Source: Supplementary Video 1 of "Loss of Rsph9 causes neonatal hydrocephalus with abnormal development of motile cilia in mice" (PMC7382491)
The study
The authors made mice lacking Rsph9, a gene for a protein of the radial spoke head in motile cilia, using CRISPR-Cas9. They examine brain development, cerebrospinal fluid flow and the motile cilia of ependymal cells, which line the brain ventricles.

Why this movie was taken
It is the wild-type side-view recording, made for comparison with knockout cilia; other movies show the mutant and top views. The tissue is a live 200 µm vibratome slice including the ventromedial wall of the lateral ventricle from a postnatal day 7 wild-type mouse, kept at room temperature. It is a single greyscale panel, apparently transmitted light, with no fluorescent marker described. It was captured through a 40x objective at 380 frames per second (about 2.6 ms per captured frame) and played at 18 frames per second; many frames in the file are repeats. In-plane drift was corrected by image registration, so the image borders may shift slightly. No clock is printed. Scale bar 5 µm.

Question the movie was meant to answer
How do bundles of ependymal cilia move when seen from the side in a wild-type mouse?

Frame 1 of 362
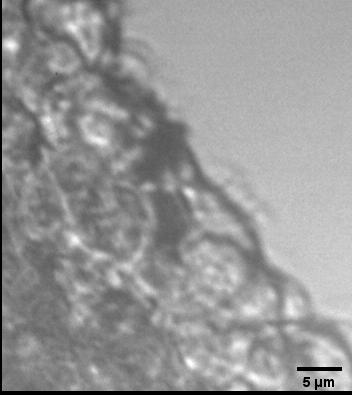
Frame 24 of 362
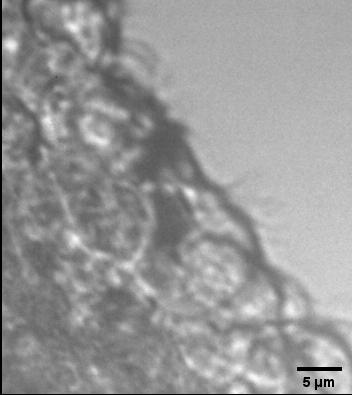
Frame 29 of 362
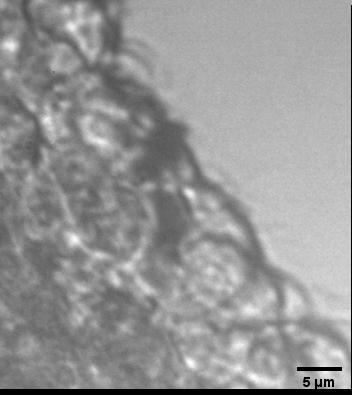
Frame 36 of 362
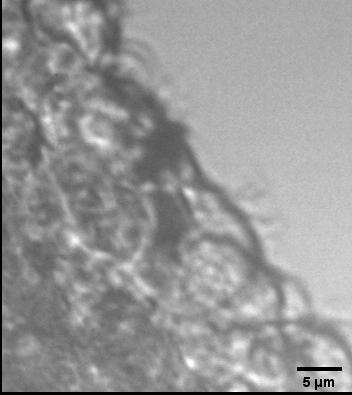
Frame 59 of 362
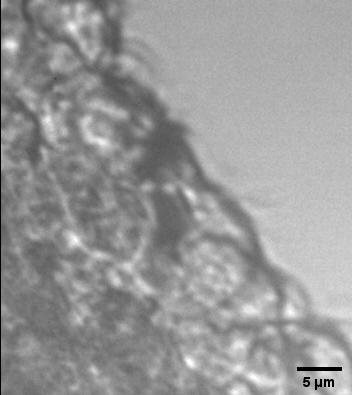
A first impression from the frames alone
A small rounded cell region away from the visible ciliary fringe repeatedly switches between a filled disc, a half disc or C, a dark-centred ring and a lower crescent. Seen: the patch is filled at frames 16, 29-31, 57-59, 83, 98, 109, 122-124, 133-139, 147-150 and 160-165. Its right side or centre darkens at 6, 26, 62, 73, 114, 140 and 155. It is a ring with a dark centre at 36-37, 88, 100-103, 129, 144, 167 and 181. It is a lower crescent or bright lower rim at 92-93, 119-121, 132, 145 and 170. The order recurs: filled, dark centre or ring, lower crescent, filled. The bright C-shaped body and bar a few micrometres away hardly change in the same frames. The earlier notes blamed focus wobble, but a whole-field focus shift should alter these neighbours too, so that reading is weak. Inference: something moves periodically within, above or below this patch. The leading guess is a ciliary tuft seen nearly end-on, on an apical surface tilted toward or away from the viewer. Alternatives are cilia beating in a small pocket or enclosed lumen, or a vacuole or bleb pushed by nearby cilia. Established: motile cilia move on this time scale, whereas cytoplasm or organelles would not normally rearrange reversibly within tens of milliseconds.

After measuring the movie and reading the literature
Flickering disc is probably beating cilia seen end-on
One 3-µm round spot in a live mouse brain slice really does flicker between bright and dark-centred about 20 to 28 times a second, most likely because beating cilia on that cell are seen nearly end-on and out of focus, although no stain or focus series tests this.

Ependymal cells carry their motile cilia in tight tufts. In a thick slice some tufts stand in profile at the edge, and others should point toward or away from the objective.

What could not be tested comes first: there is no stain, focus series or beat-blocked control, and every run between capture gaps is shorter than one cycle. The cause is therefore inferred from one patch.

The observation is real. The 2.6-µm patch has an SD of 11 grey levels, against about 2 in the C-shaped body and 0.8 in fluid. It darkens 14 times in 181 frames. The reader's filled and ring frames do not overlap; the crescent is a variable transition. Four dark phases are complete within gap-free runs.

The first reader was right to doubt focus wobble: dark and filled states differ by 18 grey levels in the patch and 0.5 in its neighbour. Vertical stage movement has another period; horizontal movement has a correlation of only 0.16, though above surrogates. Onsets are not phase-locked to the gaps, but 8 of 14 fall at or beside one. About five missing frames per gap fits best, giving a rate near 20 Hz.

Beating cilia are the best driver, about 90%. Eleven of the 12 strongest sites in the movie are periodic, and the patch is locked to none of five others tested. The dark core travels up and left in 13 of 14 events, and the rhythm extends over 6.5 x 8.3 µm.

Whether the disc is itself a tuft is less certain, about 60%. The surround brightens as the core darkens in 6 of 8 octants, but this form appeared in none of 24 periodic sites in the other three movies, including 8 en-face wild-type sites. The rim persists and lost light is largely redistributed. A static refractile bleb in front of or behind a tuft would also do this, and rounded bodies do appear at slice edges in Fig. S4.

The paper does not mention the patch. Locating cilia by oscillating brightness, down to single patches, is published, as are ependymal rates in this range. The finding is genuine but probably ordinary; only its disc-and-ring look is unmatched. The gaps, and fundamentals near half the plotted 45 Hz, call for caution with frequencies from these files.

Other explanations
1. A static round refractile body (bleb, vesicle, cell end) in the light path of a beating tuft: about 24%. For: rim persists; light lost from the core largely reappears around it (net -7524 within 12 px, -2275 within 24 px), which is refraction; no ring at en-face sites. Against: the one-way movement of the dark core, though a tuft passing over it could give this.
2. Bleb or vesicle mechanically deformed by cilia: about 7%. For: left rim edge differs by about 4 px and right by 3 px between states. Against: upper and lower edges differ by 0-1 px. Not excluded.
3. Cilia beating in a closed pocket or lumen: about 4%. No depth information for or against.
4. Focus, stage movement, illumination, compression or gaps: about 5%. Against: quiet neighbours (0.50 against 18.2); vertical stage movement has a 36.6-frame period and |r| at most 0.07; onsets are not locked to gaps (Rayleigh p 0.49; offsets p 0.43). For: 5 of 14 onsets and 4 of 13 offsets fall exactly on a gap, 8 and 6 within one frame, roughly what missing time would give (inference); horizontal stage movement has a small but above-surrogate correlation (|r| 0.16, p<0.02), about 3% of variance.

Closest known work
Nearest: PMC10394421 (opened, passages): finds beating cilia in bright-field video by oscillating pixel intensity, down to a single cilia patch. Same: periodic brightness marks cilia. Differs: airway culture; no disc and ring, no brain slice. Left as new: only the disc-and-ring appearance at one site.
PMC3555703 (opened): rat ependymal cilia 27.7 Hz at 30°C; cites 10.7 Hz for mouse at ambient temperature. Same: rate range, light-intensity methods.
PMC9178357 (opened): mouse airway and ependyma, room temperature and 37°C, 4-52 Hz. Same: rate range; differs: kymographs of visible cilia.
PMC10924229 (opened): cultured mouse ependymal cilia, median 19.9 Hz; clustered basal bodies.
PMC5996024 (opened): centriolar patches; beats counted from ImageJ z-axis profile. No flickering disc in passages read.
PMC7382491 (opened): source; top-view beating, not this patch.

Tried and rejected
Drift as cause (residual 0.02 px). Vertical stage movement as cause. Whole-field focus change (neighbours quiet). Capture gaps as the source of the cycle (no phase locking), though gaps prevent any whole cycle being seen unbroken. Phase locking to visible tufts (none). Uniform swelling of the rim (not found; two sides ambiguous). Search for the disc-ring form: 3 of 11 periodic sites in this movie passed the loose 4-of-8-octant cut, but the other two are the bleb-like body at the edge and the visible tuft; 0 of 24 passed in other movies. My earlier statement that most onsets lie away from gaps was wrong to within one frame (8 of 14 lie at or beside one) and is withdrawn.

